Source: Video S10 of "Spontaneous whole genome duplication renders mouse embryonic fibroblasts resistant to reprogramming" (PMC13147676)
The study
The authors follow primary mouse embryonic fibroblasts (MEFs) in culture, ask how cells with doubled genomes arise, and test whether the kinase p38 plays any role, using the p38 inhibitor SB203580.

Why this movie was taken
It belongs to a pair comparing passage 2 MEFs with or without 12.5 µM SB203580. This one is probably the treated culture, but no label confirms this; it could be the control. Cells carry the FUCCI cell cycle reporter: mCherry-Cdt1(30-120), red, marks G1; mAG-Geminin(1-110), green, marks S/G2/M; overlap looks yellow to orange. Fluorescence is overlaid on phase contrast. Single panel, Incucyte, 10x objective, one image every 20 min; the printed clock runs from 0 to 1 d 4 h. Scale bar 200 µm.

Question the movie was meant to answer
How do these cells progress through the cell cycle and division, and how many cells and nuclei result from each division?

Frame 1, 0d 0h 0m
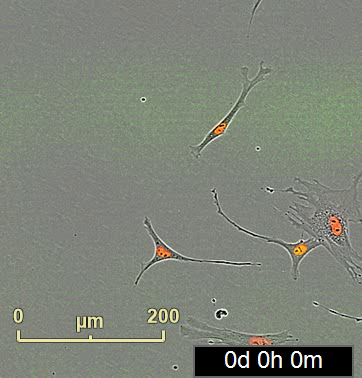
These are primary mouse embryonic fibroblasts, migratory connective-tissue cells that crawl on the dish by pushing out adhesive protrusions and retracting their rear. Each carries two FUCCI probes whose levels are set by protein destruction. SCF-Skp2 removes the Cdt1 fragment once S phase begins, and APC/C-Cdh1 removes the Geminin fragment from late mitosis through G1, so a cycling nucleus should swap Cdt1 for Geminin, lose Geminin as it divides, and pass Cdt1 to its daughters. A normal division gives two cells with one nucleus each. If cytokinesis fails, one cell keeps both chromosome sets, often as two nuclei; if mitosis is skipped, one enlarged nucleus remains. The movie can separate these routes, possibly with p38 inhibited.

At the start the culture is sparse and every cell in view is in interphase, spread and attached, with none rounded for mitosis. Cdt1 dominates in the three-pronged cell and the large flat cell, placing them in G1. The small cell touching the flat one carries both probes, as does the spindle-shaped cell more weakly, so they are probably near the G1/S transition. The flat cell's greater spread could reflect higher ploidy, age or simply strong adhesion; its nucleus appears single, and one frame cannot decide.

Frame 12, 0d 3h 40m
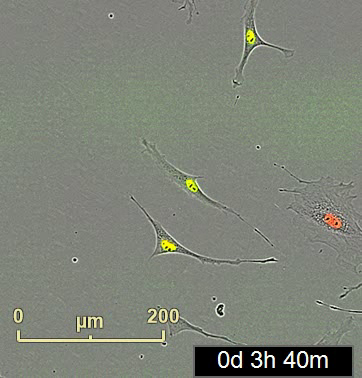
The three small fibroblasts are passing from G1 toward or into S phase, each on its own schedule. Geminin rises first in the small cell that had touched the flat cell, then in the spindle-shaped cell and last in the three-pronged one, supporting the earlier G1/S reading. This rise means that APC/C-Cdh1 has switched off, so Geminin is no longer destroyed. Cdt1 is still present alongside it, probably because SCF-Skp2 has not yet cleared it, so these cells are at the G1/S boundary or in early S. None rounds up or divides.

The first cell lets go of the flat cell and crawls about 170 µm, its thin front process widening into a lamella while its rear trails as a long tail. The spindle-shaped cell also migrates, but the three-pronged cell barely moves, so cycle entry does not require travel. The flat cell stays Cdt1-only, in a longer G1 or possibly arrested; its size alone does not show polyploidy.

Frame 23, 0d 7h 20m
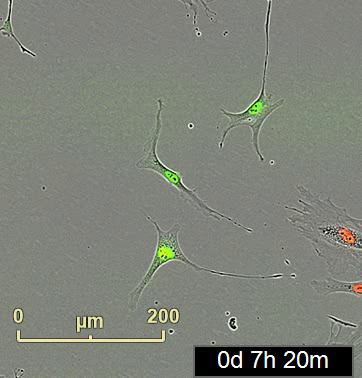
The two fibroblasts that led the way into the cycle now clear Cdt1 and are firmly in S/G2. The cell that left the flat cell and the formerly spindle-shaped cell lose it nearly in step: Cdt1 halves by about 4h 40m and reaches background by about 5h 20m, leaving Geminin almost alone. Such a fall suggests active destruction, probably by SCF-Skp2, rather than dilution, since neither cell divides. The three-pronged cell follows later and more gradually: its Cdt1 weakens after about 5 to 6 h and some remains, although its Geminin has been high since about 3 h. Geminin onset and Cdt1 loss are therefore hours apart, so residual Cdt1 cannot say how far S phase has gone. The probes cannot separate S from G2.

The formerly spindle-shaped cell keeps migrating, moving roughly 80 µm relative to the flat cell. Its front splits into several protrusions while its rear stays attached and draws out into a long tail. S-phase entry therefore does not stop its crawling. The three-pronged cell mostly remodels in place, extending a new process.

The flat cell remains Cdt1-only, as does a fibroblast arriving beside it. No cell rounds up, so nuclear outcome is still untested.

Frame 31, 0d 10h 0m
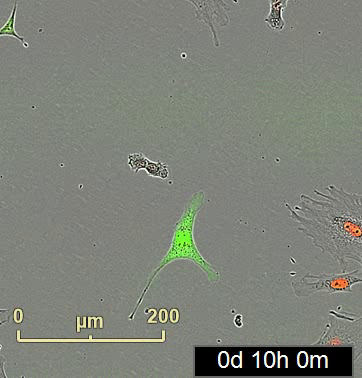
Two fibroblasts enter mitosis and appear to be dividing, the first test of nuclear outcome here. The formerly spindle-shaped cell releases its front and recoils along its anchored tail, becoming a rounded, Geminin-bright cell within 20 min, by 9h. The cell that left the flat cell thins, then rounds up between 9h and 9h 20m. Each loses Geminin within 20 min of rounding, as expected when APC/C activates around anaphase. By 10h the latter is two blebbing lobes joined by a waist, probably late cytokinesis, with cortical contractility driving the blebs. Apoptosis also causes blebbing, so respreading must confirm two living daughters; separation is not yet proven.

The three-pronged cell finishes clearing Cdt1 by about 8h 40m and withdraws its long side process. At 10h the Geminin in its cytoplasm abruptly doubles, but the nucleus still stands out and the body stays spread. A leak through a ruptured nuclear envelope, or a change in nuclear import, therefore fits better than the envelope breakdown of mitosis.

The flat cell and its neighbour remain Cdt1-only.

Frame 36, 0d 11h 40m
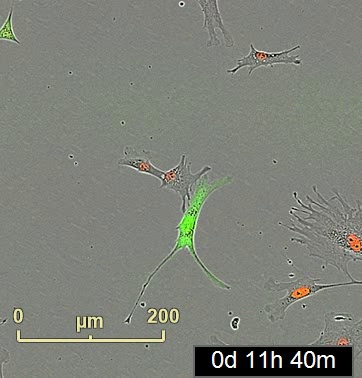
The cell that left the flat cell has produced two living daughters with one nucleus each. Its blebbing stops by about 10h 40m as both lobes spread lamellae and draw apart, ruling out apoptosis. Each nucleus regains Cdt1, as expected in G1 once mitotic destruction of Geminin is complete and Cdt1 accumulates again. A narrow connection persists, so final abscission is unproven. Farther up, a rounded cell, probably a daughter of the formerly spindle-shaped cell, pulls away from a thin thread and spreads with a single Cdt1-positive nucleus; its sister is not visible.

The three-pronged cell is not yet dividing. The Geminin that filled its cytoplasm at 10h drains back over about an hour, leaving one sharply outlined nucleus and abundant probe, whereas mitotic exit would have destroyed it. In other cells, a nuclear reporter that escapes and re-accumulates like this marks an interphase envelope rupture and its repair (PMC8657813); that is the likely reading here, though not proven. By 11h 40m its cytoplasmic Geminin rises again, indicating another leak or the approach of mitosis.

The flat cell's neighbour spills Cdt1 into its cytoplasm at 11h and holds it in the nucleus again by 11h 20m, a similar brief leak. It also starts to add a little Geminin by 11h 40m, so it is nearing G1/S. The flat cell remains Cdt1-only.

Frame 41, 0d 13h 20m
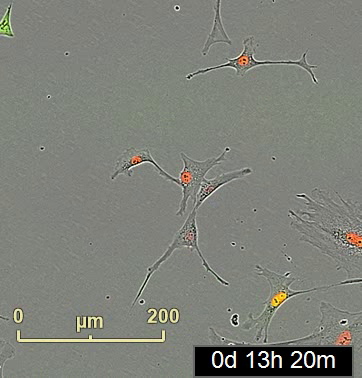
The three-pronged fibroblast divides, producing two daughters with one visible nucleus each. Its cytoplasmic Geminin climbs until 12h 20m and the nuclear outline fades while the cell is still spread, this time probably marking true envelope breakdown. By 12h 40m the body has contracted, with dark bars across it that are probably condensed chromosomes near the metaphase-anaphase transition. By 13h Geminin is gone, fitting APC/C-driven destruction, and a narrow waist separates two bodies. Incomplete rounding leaves the old processes anchored; the daughters inherit them and respread by 13h 20m. Faint Cdt1 marks early G1, but final abscission remains unproven.

The earlier daughters grow brighter in Cdt1 as G1 proceeds, and the upper one extends long opposite processes. The flat cell's neighbour continues to add Geminin to persistent Cdt1, so it is at G1/S. A second broad, thin fibroblast spreads into view below it with one large Cdt1-positive nucleus. Like the flat cell, which remains Cdt1-only, it is in G1 or arrested; neither cell's size alone shows polyploidy.

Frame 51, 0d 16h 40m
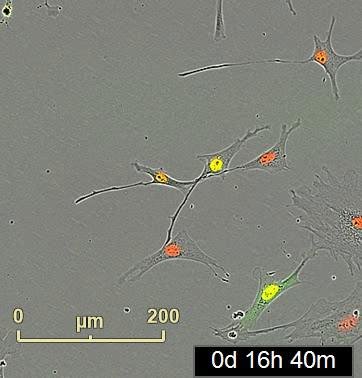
The first pair of daughters are now re-entering the cycle. In the daughter nearer the cluster's centre, Geminin joins Cdt1 by about 15h and is strong by 15h 40m; its sister follows only by about 16h 20m to 16h 40m. They reach G1/S roughly 5 to 7 h after mitosis, so sisters born together need not switch off APC/C-Cdh1 in step.

The three-pronged cell's daughters are clearly separated by 14h 20m, each with one Cdt1-positive nucleus, supporting completed cytokinesis. A process from the central daughter advances to the lower one and touches it, but this is contact between cells of different divisions, not a mitotic bridge. Above the cluster, the formerly spindle-shaped cell's daughter crawls about 100 µm in G1, trailing a long tail.

The flat cell's neighbour spills both probes into its cytoplasm at 13h 40m and has them back in a sharply outlined nucleus by 14h. Joint escape and return fits another brief envelope leak better than a change in either probe's destruction. Later it gains Geminin, some of it cytoplasmic with the nucleus still distinct, so cytoplasmic Geminin alone need not mean envelope breakdown. A Geminin-positive cell at the field's edge rounds, then stays shrunken for over 2 h, perhaps dying. The flat cell remains Cdt1-only.

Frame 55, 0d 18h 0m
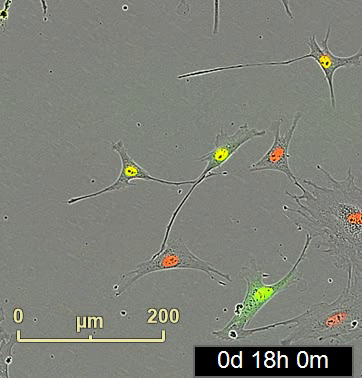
The earlier-born daughters move deeper into the next cycle, while the later pair stays in G1. The lagging sister of the first pair accumulates Geminin until it nearly matches the central daughter. The long-tailed upper daughter also adds Geminin to Cdt1 by about 17h 20m, reaching G1/S about 8 h after mitosis. Both daughters of the three-pronged cell are still Cdt1-only about 5 h after theirs, so this lag is within the range seen here and does not suggest arrest.

The flat cell's Geminin-positive neighbour gradually loses Cdt1 relative to Geminin, probably as SCF-Skp2 clears the probe in S phase. Its cytoplasmic Geminin strengthens around an intact-looking nucleus, and the central daughter now shows some too, again arguing against envelope breakdown.

The three-pronged cell's upper daughter withdraws its tail from the cluster and extends a process to the flat cell's edge, consistent with repolarising. The flat cell remains Cdt1-only, and no cell in view divides.

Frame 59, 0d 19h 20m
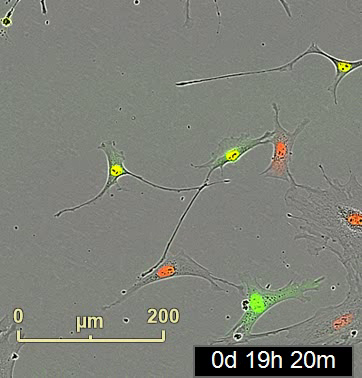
The flat cell's Geminin-positive neighbour is well into S/G2. Its residual nuclear Cdt1 keeps falling beneath strong Geminin and is largely gone by 19h 20m, probably through SCF-Skp2 destruction. This comes roughly 7 to 8 h after Geminin first appeared, a longer lag than in the first cells to clear Cdt1. The cell also withdraws its thin process toward the flat cell and builds a broader protrusion, so it keeps remodelling.

The first pair of daughters and the long-tailed one still carry both probes. Cytoplasmic Geminin strengthens in the first pair, suggesting continued accumulation, but the central daughter's Cdt1 has persisted about 4 h, so clearance is slow or incomplete. The long-tailed cell advances about 20 µm, its rear still anchored.

The three-pronged cell's daughters stay in G1. A faint cytoplasmic Cdt1 haze comes and goes in the lower one and appears in the upper at 19h 20m beside a sharply bounded nucleus. It resembles the neighbour's earlier spills, so brief nuclear leakage is plausible, but so is signal near the display threshold. The flat cell remains Cdt1-only, and none divides.

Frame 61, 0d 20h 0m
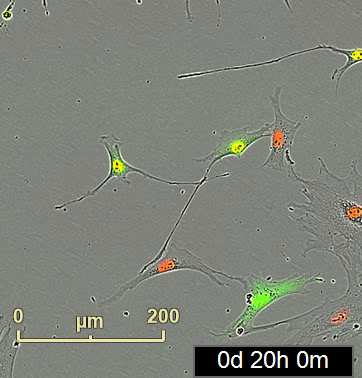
The upper daughter of the three-pronged cell returns to a strictly nuclear Cdt1 pattern. Its cytoplasmic haze is gone by 19h 40m, while the nucleus stays brightly labelled and well bounded. Such quick recovery would fit a brief nuclear envelope leak followed by repair and re-import, though a display-threshold effect remains possible. Either way, the cell stays in G1.

The flat cell's Geminin-positive neighbour now carries more Geminin in its cytoplasm, and its nucleus stands out less sharply. It could be nearing mitosis, but it remains spread, and earlier cells showed that cytoplasmic Geminin alone does not prove envelope breakdown.

The long-tailed daughter pulls its body forward another 15 to 20 µm while its tail tip stays anchored; the bent tail straightens, as expected under traction. The flat cell reshapes its ragged lamella and remains Cdt1-only. The first pair of daughters still carry both probes, so Cdt1 clearance remains slow, and none divides.

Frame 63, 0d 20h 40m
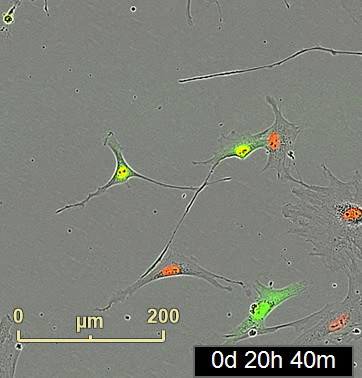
The flat cell's Geminin-positive neighbour draws in at both ends, shortening from roughly 175 to 140 µm, while keeping its Geminin. Such retraction could precede mitotic rounding, but ordinary protrusion turnover is just as possible. Its nucleus stands out more clearly from the cytoplasm again, so its weaker contrast at 20h gave no sign of envelope breakdown. The cell is still in interphase, with S and G2 not separable.

The long-tailed daughter migrates out of view while its tail tip holds fast to the dish, stretching the tail by at least 40 µm. Its front probably keeps pulling while old rear adhesions release too slowly to follow. Its next division may now go unseen here.

The central daughter broadens its contact with the three-pronged cell's upper daughter. The two remain in different phases, the first carrying both probes and the second Cdt1 only, so contact has not aligned their cycles. The flat cell stays Cdt1-only, and none divides.

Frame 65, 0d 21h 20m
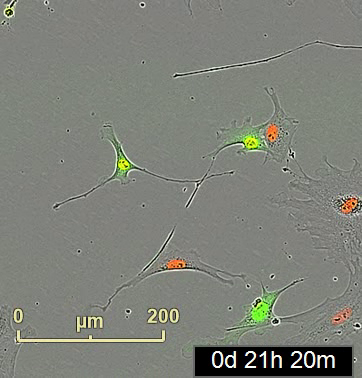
The strand linking the central daughter to the three-pronged cell's lower daughter parts between 20h 40m and 21h. A gap of about 30 µm opens within 20 min and then barely widens, so release was quick, and the straight stumps are probably still held by adhesions. The strand was the process that the central daughter had earlier extended until its tip lay along the lower cell, so traction has probably snapped it near its middle and stranded its far end there. The central daughter's nucleus also shifts about 10 to 15 µm toward the upper daughter, perhaps helped by lost tension.

The Geminin-positive neighbour collapses its upper protrusion to a thin process. At its opposite end, a faint Geminin-containing lamella spreads, apparently its own, so repolarisation now explains its retraction better than mitotic rounding.

The flat cell stays Cdt1-only while advancing its thin lamella nearly 20 µm. The first pair still carry both probes, and none divides.

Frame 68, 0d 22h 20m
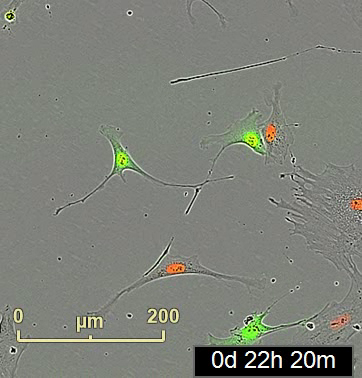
The flat cell's Geminin-positive neighbour redistributes its Geminin but remains in interphase. At 22h the probe in its cytoplasm roughly doubles as the body spreads along its lower lamella, yet the nucleus can still be picked out. By 22h 20m the cytoplasmic signal is falling, the body narrows and its processes thin around a distinct nucleus. This resembles the three-pronged cell at 10h, where such a surge reversed without mitosis, so a brief nuclear leak or altered import is likelier than envelope breakdown. No condensed chromosomes or furrow are visible; it is probably late in S/G2.

The first pair of daughters now shift from Cdt1 toward Geminin, though both keep some Cdt1. The probe has been falling since about 21h in both, which fits destruction by SCF-Skp2 after many hours with both probes.

The flat cell reverses last hour's advance: its lamella withdraws into fingers with anchored tips as the nucleus moves about 10 µm away, still Cdt1-only. The long-tailed daughter's tail thins into beads along the stretch nearer its unseen body, while its thicker end stays attached. The membrane there may be close to breaking. No cell divides.

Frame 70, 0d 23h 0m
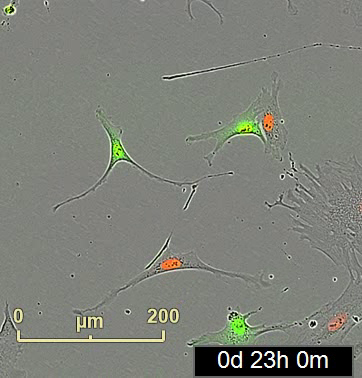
The first pair of daughters are clearing Cdt1 while Geminin stays high, and the one that started later is now ahead. The lagging sister's nucleus shifts from mixed to almost pure Geminin by 23h, while the central daughter still keeps clear nuclear Cdt1. Geminin stabilisation and Cdt1 destruction, probably by SCF-Skp2, are therefore not separated by a fixed delay, even between sisters. The lag is long enough, 5 h or more before Cdt1 begins to fall, that residual Cdt1 here need not mean early S phase.

The central daughter's thin process breaks or slips free where it crosses its sister's process. It recoils by roughly 25 µm within 20 min, leaving a stub on the dish. This fits the strand that parted by 21h having been the central daughter's own process, pulled until it failed.

The Geminin-positive neighbour keeps its Geminin, extends its lower front and shows a more distinct nuclear region, as expected of a cell still in interphase. Both daughters of the three-pronged cell remain Cdt1-only about 10 h after division, already a longer G1 than in the first pair. The long tail's beading spreads toward its anchored end. None divides.

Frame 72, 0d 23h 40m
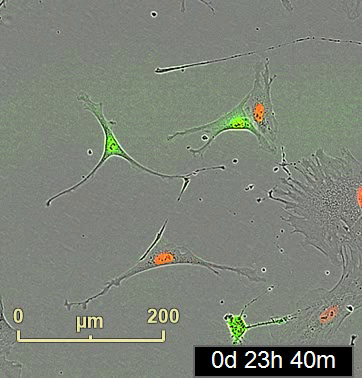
The Geminin-positive neighbour abruptly collapses its spread body, probably entering mitosis. Within 20 min, by 23h20m, it withdraws the lower front it had extended at 23h and becomes a compact, angular body with thin, beaded processes still anchored. Its separate nuclear outline is lost in the same step. Cortical contraction and adhesion loss probably drive this. Retained Geminin would place it before anaphase, since APC/C has not cleared the probe. However, its coarse, irregular surface also fits apoptotic shrinkage, and no metaphase plate or furrow is visible; loss of Geminin with two respreading bodies would settle it.

The central daughter still carries both probes while extending two processes roughly 15 to 20 µm, so its slow Cdt1 clearance does not halt protrusion. The flat cell pulls back a lamellar finger, leaving fragments behind. Both daughters of the three-pronged cell stay in G1; the lower one's cytoplasmic Cdt1 haze at 23h20m is gone by 23h40m, with its nucleus still sharply bounded.

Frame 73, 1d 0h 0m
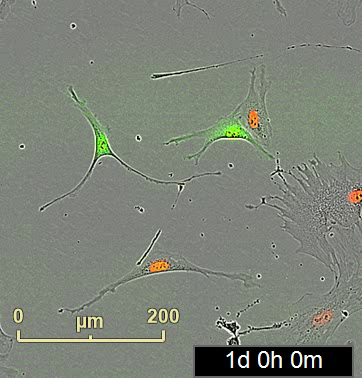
The flat cell's Geminin-positive neighbour has probably passed into late mitosis, although death remains possible. Within 20 min it loses its visible Geminin, as expected when APC/C destroys the probe around anaphase, and its angular body becomes two small, blebbing lumps joined by a narrow waist. The cell that left the flat cell looked much like this at 10h and gave two living daughters. Here the lumps look more ragged and one process breaks into separate beads; a dying cell could also lose soluble Geminin through a leaking membrane. Two respreading, Cdt1-positive bodies would confirm division.

The long-tailed daughter's tail finally breaks along its beaded stretch, opening a gap of about 35 µm. Thinning under traction probably caused this, and the thick end, still stuck to the dish, is now separated from its cell.

The flat cell re-extends a finger roughly 20 µm toward fragments it had left behind, still Cdt1-only. The three-pronged cell's upper daughter remains in G1. Its lower sister's nucleus carries slightly more Geminin than before, about 11 h after division, so it may be starting toward G1/S.

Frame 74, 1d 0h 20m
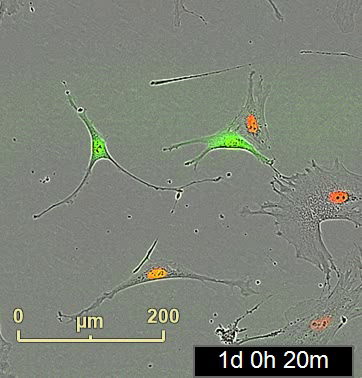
The flat fibroblast abruptly releases part of its lamella, between its nucleus and the Cdt1-positive fibroblast below. Within 20 min a smooth, taut arc opens between points still anchored, as expected when adhesions fail and actomyosin tension pulls the edge in. Its nucleus moves roughly 20 µm toward the cluster, so this side probably acted as a rear. It remains Cdt1-only.

The central daughter's nuclear Cdt1 falls further, leaving a faint remnant beneath Geminin, which also fills its spread cytoplasm. The cell is in S/G2, and the probes cannot say how late. The three-pronged cell's lower daughter gains Geminin for a second frame while keeping Cdt1, so it is probably reaching G1/S about 11 h after division.

The Geminin-negative neighbour has not respread: one ragged lump is visible, and the other may lie behind the clock. Its beaded process now looks continuous, weakly favouring survival, but division remains unconfirmed.

The broken tail's ends retract, about doubling the gap to nearly 70 µm, consistent with residual tension.

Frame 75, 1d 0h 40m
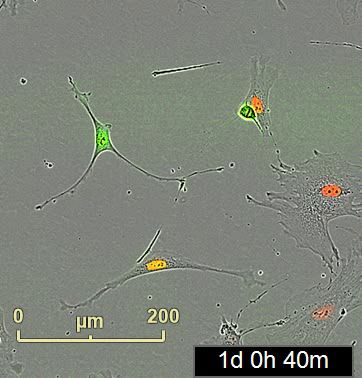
The central daughter enters mitosis. Within 20 min its body, about 150 µm long, releases its broad adhesions and collapses into a compact, Geminin-rich ball against the three-pronged cell's upper daughter. Fine retraction fibres and one short process still tether it. A dark bar crosses the ball and is probably the metaphase plate. Retained Geminin fits a cell before anaphase, as APC/C has not yet destroyed the probe. It has taken about 15 h from its own birth. Its Cdt1 began to fall only about 3 to 4 h earlier and a trace lingered 20 min before rounding, so in this cell the probe persisted through much of S/G2.

The three-pronged cell's lower daughter now has a clearly mixed Cdt1-Geminin nucleus, supporting G1/S nearly 12 h after division.

The flat cell's former Geminin-positive neighbour shows a thin lamella and a hint of Cdt1 beside its ragged lump, favouring a living daughter, though a second is not visible. The flat cell remains Cdt1-only.

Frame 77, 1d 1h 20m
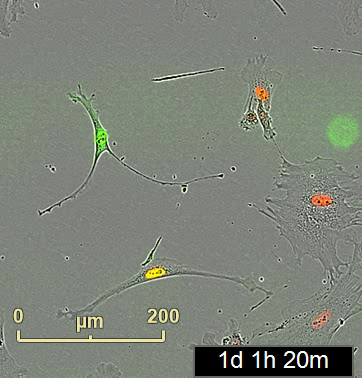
The central daughter completes a bipolar division, giving two bodies with one visible nucleus each. Twenty minutes after the presumed metaphase plate it has lost Geminin, as expected when APC/C destroys the probe, and two compact bodies lie along the line of its retained process. By 1d 1h 20m both are roughened and spreading, with faint Cdt1 returning as G1 begins. This confirms my metaphase reading and argues against death, though final abscission remains unproven. Its sister is still undivided, with strong Geminin in nucleus and cytoplasm.

The upper daughter of the three-pronged cell, pressed against the dividing cell, shows a cytoplasmic Cdt1 haze at 1d 1h that is gone 20 min later. Squeezing could briefly open its nuclear envelope, but that is a guess. The lower daughter gains more Geminin, strengthening G1/S.

The flat cell's former Geminin-positive neighbour now has clearer lamellae around a faintly Cdt1-positive lump, favouring survival, although its beaded process is fragmenting. The flat cell stays Cdt1-only.

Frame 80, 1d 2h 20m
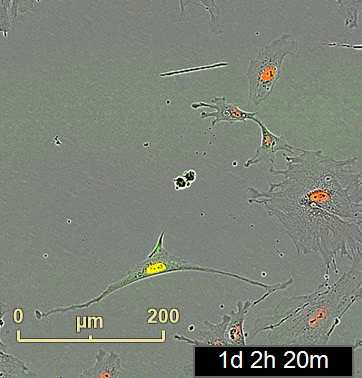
The central daughter's sister enters mitosis and has probably divided. By 1d 2h it drops two long processes and its body recoils about 125 µm along the third, still anchored, becoming a small, rounded, Geminin-containing cell. Contractile tension probably pulls it in as its other adhesions fail. By 1d 2h 20m nearly all Geminin is gone and two compact bodies touch, as expected after APC/C activation and furrowing; respreading must still exclude death. Its cycle took about 16 h, close to the central daughter's 15 h despite their staggered G1/S.

The central daughter's two progeny flatten and crawl apart, each with one Cdt1-positive nucleus, but a thin link leaves abscission unproven. The flat cell's former neighbour now shows two Cdt1-positive nuclei in apparently separate lamellae, which supports division over death, although a binucleate cell is not excluded.

The three-pronged cell's lower daughter gains cytoplasmic Geminin. The strand stump beside it brightens too and now sits on a pointed extension of its body, so the cell has probably spread onto the stump or joined it. Its upper sister and the flat cell remain Cdt1-only.

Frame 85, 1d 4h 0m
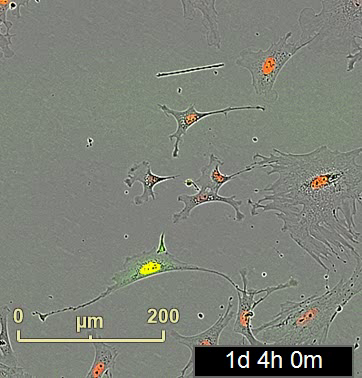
The central daughter's sister completes division: its two compact bodies become two living, mononucleate daughters. By 1d 2h 40m they are blebbing lobes joined by a waist. Lamellae spread within another 20 min, the bridge thins, and by 1d 4h a gap separates them, supporting abscission and excluding death. Faint Cdt1 returns as G1 begins. The small rounded body beside the bridge is not a midbody: it sat at this spot on the mother's process before she rounded, and is probably the shrunken upper stump of the strand that parted by 21h.

The central daughter's progeny also lose their link by about 1d 2h 40m to 1d 3h. One later crawls to its newborn cousins, trailing a process still anchored near the flat cell.

The flat cell's former neighbour has become two separate cells, which now excludes a binucleate outcome. The three-pronged cell's lower daughter gains Geminin but keeps Cdt1; its sister stays in G1. The flat cell remains Cdt1-only after 28 h, suggesting prolonged G1 or arrest.

Every followed division with both products visible gave two mononucleate cells; none showed genome doubling, though this small, unlabelled field cannot judge p38.

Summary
These fibroblasts alternate between crawling interphase and brief mitosis, with protein destruction driving the FUCCI switch. Three cells with both probes or Cdt1 alone gain Geminin by 3h 40m, as APC/C-Cdh1 switches off; two lose Cdt1 by about 5h 20m and the three-pronged cell by 8h 40m. They divide between about 9h and 13h 20m. Each contracts, either into a ball or while partly anchored, and loses Geminin around anaphase; visible daughters respread and regain Cdt1. One cell's daughters re-enter G1/S by 15h and 16h 40m, then divide about 15 and 16 h after birth, near 1d 1h and 1d 2h 20m. Across followed cells, Geminin rises roughly 8 to 12 h before mitosis, while Cdt1 falls by half only about 3 to 5 h before it, so cells with both probes are often well into S/G2. The three-pronged cell's daughters are slower: the lower gains Geminin after about 11 h, while the upper is still in G1 at 1d 4h. The flat cell's neighbour divides around 1d 0h, and its ragged lumps prove to be living daughters. The flat cell stays Cdt1-only for 28 h, and a second broad fibroblast from about 13h, in a long G1 or arrest. Probes sometimes spill briefly into the cytoplasm and return, probably through short nuclear leaks. Cells keep crawling through G1 and S/G2.

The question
The movie answers this partly. Five divisions with both products visible each gave two cells with one visible nucleus apiece: the cell that left the flat cell (10h to 11h 40m), the three-pronged cell (12h 40m to 14h 20m), the flat cell's neighbour (1d 0h to 1d 4h), the central daughter (1d 0h 40m to 1d 3h) and its sister (1d 2h to 1d 4h). The formerly spindle-shaped cell showed only one daughter. I saw no binucleate product and no clear skipped mitosis. Such a product would be recognisable: in another FUCCI movie of this paper (Additional file 11), a cell rounds, loses Geminin and respreads as one cell with two nuclei, which later gain Geminin together. But 20 min sampling could miss transient steps, abscission was not always proven, and DNA content was not measured. With few cells and unknown treatment, p38's role cannot be judged.

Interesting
1. The three-pronged cell's daughters share a birth but not a G1 length: the lower reaches G1/S after about 11 h, while the upper is still in G1 after 15 h. Inherited p21 or CDK2 activity might differ. The difference is clear, the cause a guess. Tracking many sister pairs with a CDK2 sensor and endogenously tagged p21 would test it.

2. The crawling daughter's tail breaks near 1d 0h, and its anchored end remains as a compact rod at 1d 4h. Adhesions there apparently outlast membrane continuity. I am confident of the break, less so of its mechanism. Imaging tagged paxillin and a membrane marker, with and without blebbistatin, would test it.

3. The strand that parted by 21h had grown from the central daughter, yet its lower stump shows Geminin only from about 1d 1h, as the lower daughter gains it and spreads around it; the tail rod shows none. The lower daughter may have covered the stump or fused with it. Mosaic membrane labels and photobleaching would show whether their cytoplasm is continuous.

